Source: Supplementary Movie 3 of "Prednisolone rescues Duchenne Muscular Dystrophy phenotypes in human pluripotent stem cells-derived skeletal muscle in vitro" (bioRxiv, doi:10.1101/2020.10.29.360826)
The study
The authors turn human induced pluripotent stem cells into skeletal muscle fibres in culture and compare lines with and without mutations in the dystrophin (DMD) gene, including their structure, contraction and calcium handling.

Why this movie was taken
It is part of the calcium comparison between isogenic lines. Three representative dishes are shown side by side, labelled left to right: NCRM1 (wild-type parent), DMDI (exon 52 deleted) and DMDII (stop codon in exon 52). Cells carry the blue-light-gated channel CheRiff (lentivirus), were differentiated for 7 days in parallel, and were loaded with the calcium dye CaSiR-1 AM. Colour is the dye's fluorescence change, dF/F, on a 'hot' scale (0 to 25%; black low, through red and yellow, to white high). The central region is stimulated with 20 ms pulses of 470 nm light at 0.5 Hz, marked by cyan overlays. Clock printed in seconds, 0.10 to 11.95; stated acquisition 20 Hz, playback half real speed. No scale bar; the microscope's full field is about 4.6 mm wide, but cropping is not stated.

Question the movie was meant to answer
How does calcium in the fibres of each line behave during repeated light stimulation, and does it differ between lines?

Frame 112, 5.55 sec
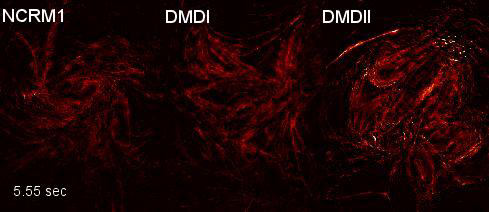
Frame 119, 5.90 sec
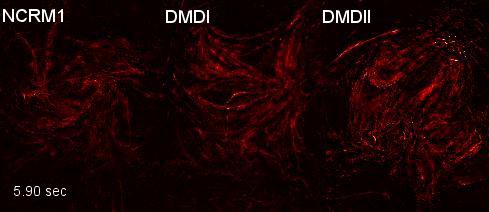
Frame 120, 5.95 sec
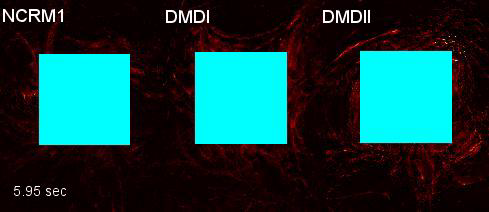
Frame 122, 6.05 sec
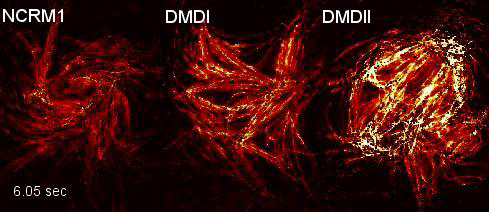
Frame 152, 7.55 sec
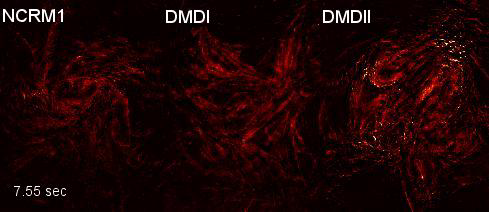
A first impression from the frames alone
Two mutant edge fibres fire hundreds of milliseconds late and only on some pulses. Seen: the outer fibre rises only weakly with the first pulse, then jumps about 0.8 s after it. It does not jump after the second pulse, and fires about 0.2 s after the third and 0.5 s after the fourth. The fibre beside the junction jumps about 0.4 s after the second pulse and 0.3 s after the fourth, but not late after the first or third. On the first three pulses only one of the two fires late. Each event rises abruptly, stays smooth and decays slowly, and the outer fibre was not obviously active before stimulation. Inference: earlier notes favoured failure at a branch point, but other unlit fibres follow within about 20 ms, so slow or failed conduction alone cannot easily account for delays of 0.2 to 0.8 s that change from pulse to pulse. Afterdischarge, slow depolarisation from calcium entry, or stretch-triggered firing as neighbours shorten or relax should be considered. Stretch-activated entry has been linked to dystrophin loss in other muscle, but one dish cannot make that link here.

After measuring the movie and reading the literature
Edge muscle fibres fire late, irregularly after pulses
In one dish of lab-grown muscle lacking dystrophin, two fibres outside the lit square gave abrupt calcium rises 0.2 to 0.8 s after only some light pulses (5 of 8 chances), but irregular or self-generated rises also occur elsewhere, so whether the light caused them, and whether the mutation matters, is untested.

The observation is real but small: 5 late jumps in 8 chances, from two fibres over four pulses in one DMDII dish. Rim fibre A, outside the lit square, jumps from about 2% to 10-11% dF/F about 0.8 s after pulse 1, not at all after pulse 2, 0.2 s after pulse 3 and 0.5 s after pulse 4. Edge fibre B jumps late only after pulse 2 (0.4 s) and pulse 4 (0.3 s). Lines 7 px to either side do not jump, the fibre barely shifts and the change is a single bright peak, so motion does not explain it. The rise spans the fibre in one or two frames, too fast for a slow calcium wave. That it is an action potential is inferred.

Whether light causes the jumps is unresolved. The test available, clustering of unlit events after pulses, came out mixed. In DMDII at a strict threshold, 6 of 7 event groups fall 0.2-0.8 s after a pulse (p=0.012), but at lower thresholds this weakens to 6 of 9, 7 of 12 and 6 of 15 (p=0.07, 0.11, 0.50), and DMDI shows no clustering. The rate of unlit events is no higher with light than before it. One fibre at the DMDI/DMDII panel border fires every 2.3-2.65 s from before stimulation, drifting against the pulses, and DMDII has a multi-fibre burst before any light. The silence of A and B before light is therefore weak evidence.

I put unreliable, indirectly prompted firing at the edge of a coupled network at about 42% and free-running firing at about 40%. Stretch and intrinsic afterdischarge have no specific support. Nothing ties the events to dystrophin: intermittent late rises appear in DMDI and, small, in wild type, although dim wild-type signals make counts incomparable.

Movie 4 has one late jump in an unlit mutant (TX1-UNC) patch, 1.8 s after a weak pulse response, and none in the dimmer corrected dish; Movie 5 has none but was lit everywhere.

Figure 5 and the passages read give averages over the stimulated region, which would leave out unlit edge fibres. The nearest opened paper, PMC5095645, already describes interconnected cultured myotubes with bursts and suspected conduction failure, and PMC4672046 describes spontaneous firing of human myotubes. What is left as new is the description in light-driven mutant fibres. Recordings with and without light in several dishes per line, with voltage imaging, a sodium-channel blocker and a myosin inhibitor, would decide.

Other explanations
1. Spontaneous firing independent of pulses, about 40%. For: one fibre at the DMDI/DMDII panel border fires at frames 36, 89, 136, 184 and 230 (5 events, 2.3-2.65 s apart), from before stimulation and drifting against the 2.0 s cycle; DMDII shows a multi-fibre burst at frames 32-39 before light; unlit event rate is unchanged by light. A and B rates (3 and 2 in 8 s) predict silence through the 4 s baseline with probability about 0.22 and 0.37 (my arithmetic), so their quiet baseline is weak evidence. Against: strict-threshold clustering only.
2. Stretch-triggered firing as neighbours shorten or relax, about 8%. For: plausible in a contracting culture. Against: no support beyond that; latencies vary (0.2, 0.5, 0.8 s, none) while the dish-mean response repeats; A does not visibly shift. Strain was not measured.
3. Slow depolarisation or afterdischarge within the fibre, including calcium entry, about 8%. For: B has a small early rise. Against: A is flat or falling before the pulse-1 and pulse-4 jumps.
4. Motion, focus, blur or compression artefact, about 2%. Against: checks.
Slow simple conduction is unlikely because the fibre itself rises in 1-2 frames; intermittent coupling failure belongs to the best explanation.

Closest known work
Nearest: PMC5095645 (opened by keyword), rat cultured myotubes with spontaneous bursts, apparent electrical interconnection, and discussion of action potential failure at bifurcations. Same: intermittent, partly synchronous firing in a coupled myotube culture. Left as new: only the description of late and skipped single-fibre calcium jumps after patterned light in human dystrophin-mutant fibres (5 of 8 chances, one dish).
PMC4672046 (opened by keyword): human stem-cell myotubes with spontaneous repetitive and evoked action potentials. Differs: not dystrophic, no late responses in the passages.
PMC4642533 (opened by keyword): DMD iPSC myotubes with excess Ca2+ entry on electrical stimulation, TRP channels proposed. Differs: plate averages, no late single-fibre events.
PMC4425971 (opened by keyword): malformed mdx fibres with wider, slower action potentials. Differs: adult mouse fibres, no delays of hundreds of milliseconds in the passages.
PMC2575405 (abstract only): mechanosensitive disinhibition of Ca2+ sparks in mdx fibres; plausibility of stretch only.

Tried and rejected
Robust post-pulse clustering: tested at five thresholds with simultaneous events merged; fails at 0.6, 0.8 and 1.0 (p=0.50, 0.11, 0.07), holds only at 1.2 and 1.5 (p=0.012, 0.028), and is absent in DMDI. The first submission leaned on one threshold; its 11 of 13 becomes 12 of 13 when 0.8 s itself is included.
Mutant-only claim: unproven. DMDI has late rises (x210-240,y26-37 near frame 112; x231-250,y92-97 near 117, 183, 233), wild type small ones (x117-126,y39-43 near 131 and 213). But at thresholds of 1.0 and above wild type has 0 events; its signals are dimmer, so a fixed threshold under-detects there and the counts favour neither view.
Displacement: rejected. Slow calcium wave: rejected. Conduction direction: 1 of 3 events, not claimed. Refractoriness of A: suggestive ordering in 3 pulses, contradicted by the rested first response being slowest.
Events at 0.15-0.4 s partly reflect contraction. Detectors recovered A and B but mask the first 0.15 s or more after pulses, so A's pulse-3 jump is not in the a check and a check counts.

